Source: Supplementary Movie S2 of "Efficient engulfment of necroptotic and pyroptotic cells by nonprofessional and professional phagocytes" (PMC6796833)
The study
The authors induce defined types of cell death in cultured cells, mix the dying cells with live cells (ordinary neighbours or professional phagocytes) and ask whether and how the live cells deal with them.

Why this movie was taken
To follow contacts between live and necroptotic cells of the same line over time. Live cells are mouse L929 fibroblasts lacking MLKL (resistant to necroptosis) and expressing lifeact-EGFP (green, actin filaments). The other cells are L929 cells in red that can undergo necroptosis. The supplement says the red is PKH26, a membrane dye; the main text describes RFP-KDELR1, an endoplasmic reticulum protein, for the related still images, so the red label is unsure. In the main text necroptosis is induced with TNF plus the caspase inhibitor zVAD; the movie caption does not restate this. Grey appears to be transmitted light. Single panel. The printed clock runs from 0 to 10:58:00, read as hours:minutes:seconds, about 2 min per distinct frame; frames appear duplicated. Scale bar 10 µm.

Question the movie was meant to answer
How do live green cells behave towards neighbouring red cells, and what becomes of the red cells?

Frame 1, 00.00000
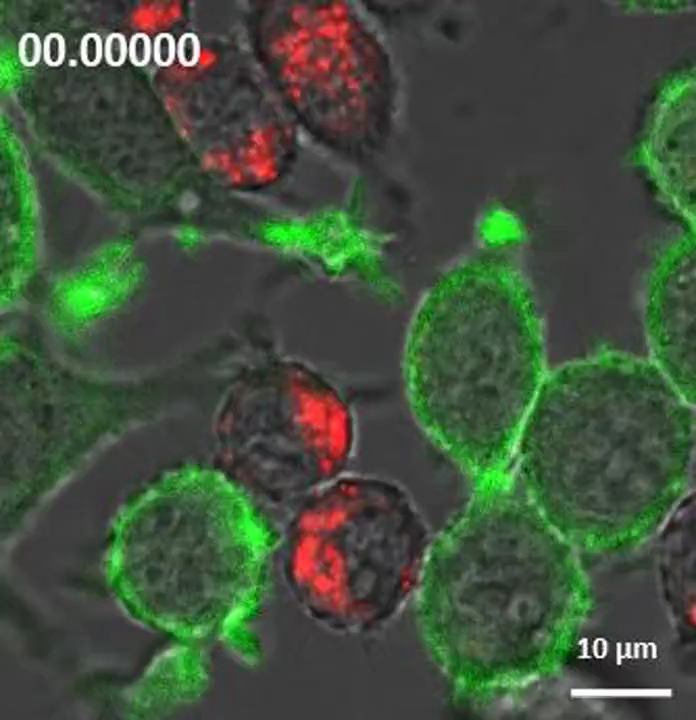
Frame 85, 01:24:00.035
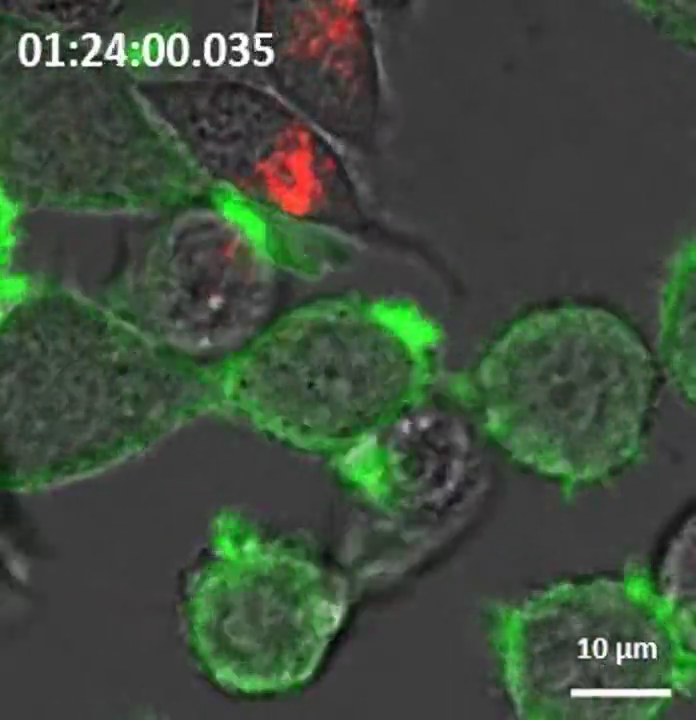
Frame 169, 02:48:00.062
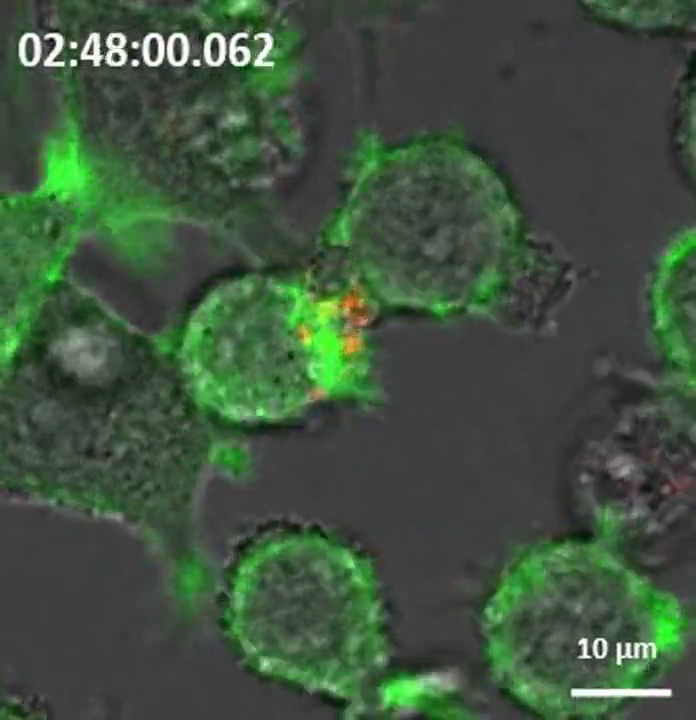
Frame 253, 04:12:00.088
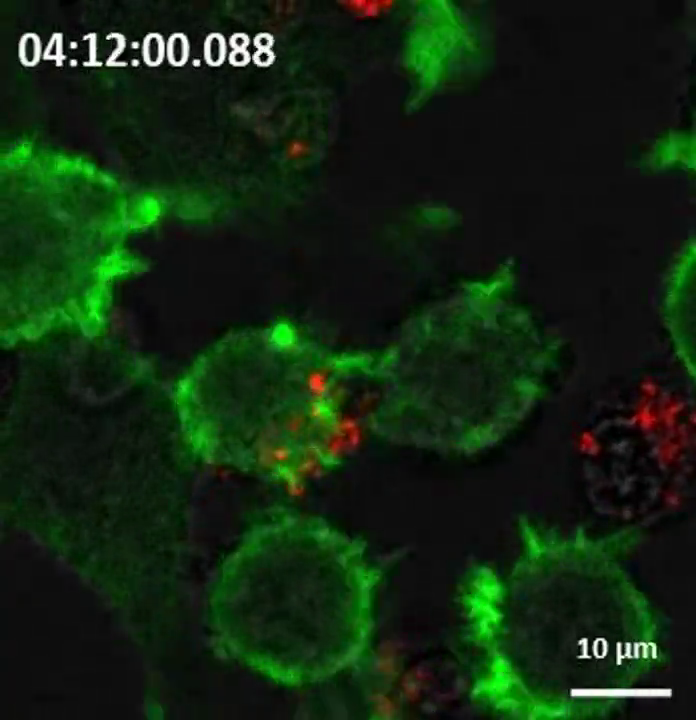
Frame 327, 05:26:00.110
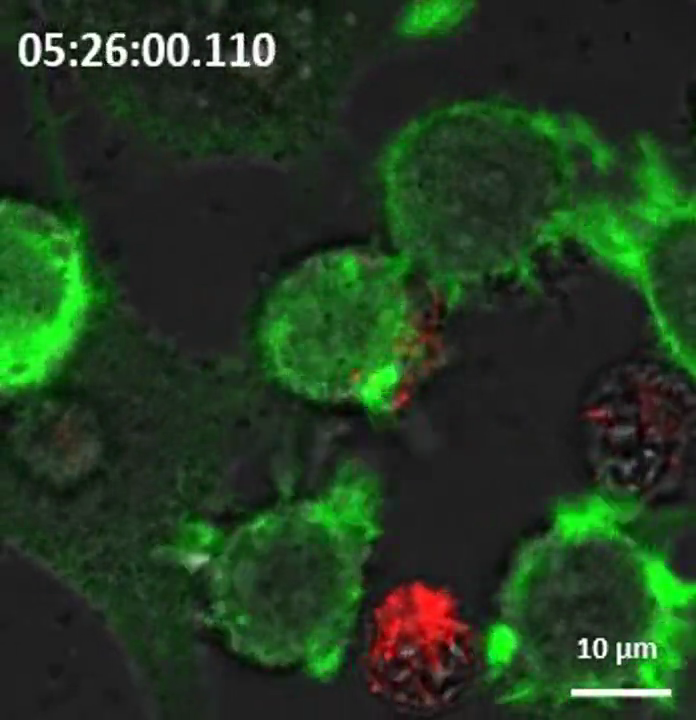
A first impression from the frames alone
Live cells squeeze a neighbour that still looks intact, before it swells and turns granular. Seen: between 18 and 36 min, actin-rich margins of several live cells converge on a labelled cell that still has a sharp outline and flatten it, with the label pushed to one side of a clear round region. After the grip loosens, the cell re-rounds, swells and becomes coarsely granular by 50-58 min under an actin meshwork. Known: phosphatidylserine can be exposed before membrane rupture in necroptosis. Inference: recognition may begin before lysis, so the live cells could mechanically hasten rupture or engage a cell that might otherwise recover. The order is clear, but causality is not, and this is one well-resolved case.

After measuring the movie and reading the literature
Neighbours grip one dying cell before visible rupture
Living mouse fibroblasts wrapped one dying neighbour in actin-rich arms and deformed it about 26 minutes before it visibly changed like a ruptured cell, but other dying cells swelled with little or no such contact, so the squeeze is not needed for the swelling.

The tests that would settle cause cannot be run here: there is no permeability dye, no healthy red target and no blocked neighbour. The nearest available test, whether cells swell without being gripped, came out against the grip being necessary.

What is seen is clear for one cell. In Movie S2 two green cells lie against or near the lower red cell for about 20 minutes. At 24 min an actin-rich margin indents it; by 30 min bright green lies in 80% of directions, against at most 8% before. Its axis ratio falls from 0.83 to 0.60, then it re-rounds. Its bright rim inverts at 48-50 min and it turns granular, while the red cell beside it inverts about 10 min later in the same focus. Corrections to the first account: the label was off-centre from the start, and actin is re-covering the cell as the rim inverts.

Near-complete gripping is 1 of 5 assessable cells. Some actin contact precedes swelling in 4 of 5, but in the other three it is small: at most 0.15, 0.12 and 0.16 of directions at the thresholds used, and the upper cell scored 0.12 at frame 1 without consequence. The elongated cell's contact onset is hidden by defocus. Only the S1 lower-left cell adds clear deformation, by one neighbour.

The fifth cell, on the right in S1, swells at about 110-118 min with bright green in at most 2% of directions around its edge until 124 min; the same measure finds later contact. A green tip is nearby, so it is ungripped rather than isolated. Two more cells, cut by the image edge, change without bright green on their visible part; counting them makes it 4 of 7. Gripped and ungripped S1 cells swell within about 10 minutes of each other. The simplest reading is that neighbours respond to some cells already dying, whose timing is mainly their own. Acceleration is untested.

The source reports cups and ripping in this movie but no grip before swelling. Its permeability test scores completed uptake at 8 h (Fig. 1k), and its Fig. S1b already contains annexin-positive, Sytox-negative necroptotic cells. The nearest paper opened shows necroptotic L929 cells exposing phosphatidylserine before permeabilisation, though annexin V did not block uptake here. What remains new is one well-resolved example with ordinary neighbours; I found no paper timing such contact, but searches covered titles and abstracts only.

Verdict: a real observation and a modest qualification of the paper's sequence. The causal claim is not shown.

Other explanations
1. The grip hastens rupture. For: order of events and strong deformation in one cell. Against: that cell survives the tightest phase and re-rounds before inversion; S1 gripped and ungripped cells swell within about 10 min of each other; the S2 cell with small contact and the S2 topmost cell change at similar times. About 12% as a material contributor; not excluded.

2. Chance contact between crowded, motile cells. For: protrusions occur with no target; contact is small in 3 of the 4 contacted cells; the upper cell scores 0.12 at frame 1 without consequence. Against: several margins converge on the lower cell after about 20 min of quiet abutment, and S1 repeats quiet abutment then an actin band. About 25% for the three small contacts, about 8% for the lower cell.

3. The cell was already leaky when gripped. For: no dye; texture rises by frames 37-41; source Fig. 1k. Against: sharp bright rim and dark interior until frame 49. About 25%; it overlaps the main explanation, which covers visible change only.

4. Focus or overlay artefact. Against: two cells invert at different times in the same frames. Below 5% for the order; areas remain focus-limited.

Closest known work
Nearest opened: PMC5501695 (selected passages). Necroptotic cells, L929 included, expose phosphatidylserine before permeabilisation, viability can be restored in that window, and macrophages take such cells up. Same: recognition is possible before lysis. Differs: professional phagocytes in the passages read, no imaging of a neighbour's actin grip. What is left as new: one live-imaged example of near-complete grip and deformation of a still refractile necroptotic cell by ordinary same-line neighbours.

PMC6796833 (source, opened in full): same cells and movie; cups and ripping reported, first contact not timed.

PMC7305196 (opened, selected passages): annexin V hotspots near cell contacts 1-3 h before death; adjacent HT29 cells die about 25% faster. Differs: MLKL-competent neighbours and MLKL at junctions, not gripping by MLKL-deficient cells.

Abstract only: PMC4867531 (engulfment assists a programmed death in C. elegans), PMC9205596 (fly cyst cells eliminate live progenitors), PMC13079925 (lethal nibbling with hyperactive Rac), PMC7810754 (neighbour lamellipodia in apoptotic extrusion).

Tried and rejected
Automatic outline: too stiff for the concave shape, wrong after inversion; replaced by hand outlines. Texture as a sharp lysis clock: rejected because green overlay raises it. Label displacement as evidence of squeezing: rejected, present at frame 1 and in the ungripped S1 cell. Size at frame 51: actin shell and cell edge merge. First version of the S1 control measured green within 10 px of the label, which is not the cell edge; repeated around the cell edge with three thresholds, same result but with dim green up to 0.08 by frame 116. First version called all four contacts alike; a check shows only the S2 lower cell is near-encircled, so the claim was narrowed. S1 top-right cell: already swollen on entering view. S1 red fragments as proven early nibbling: left open.

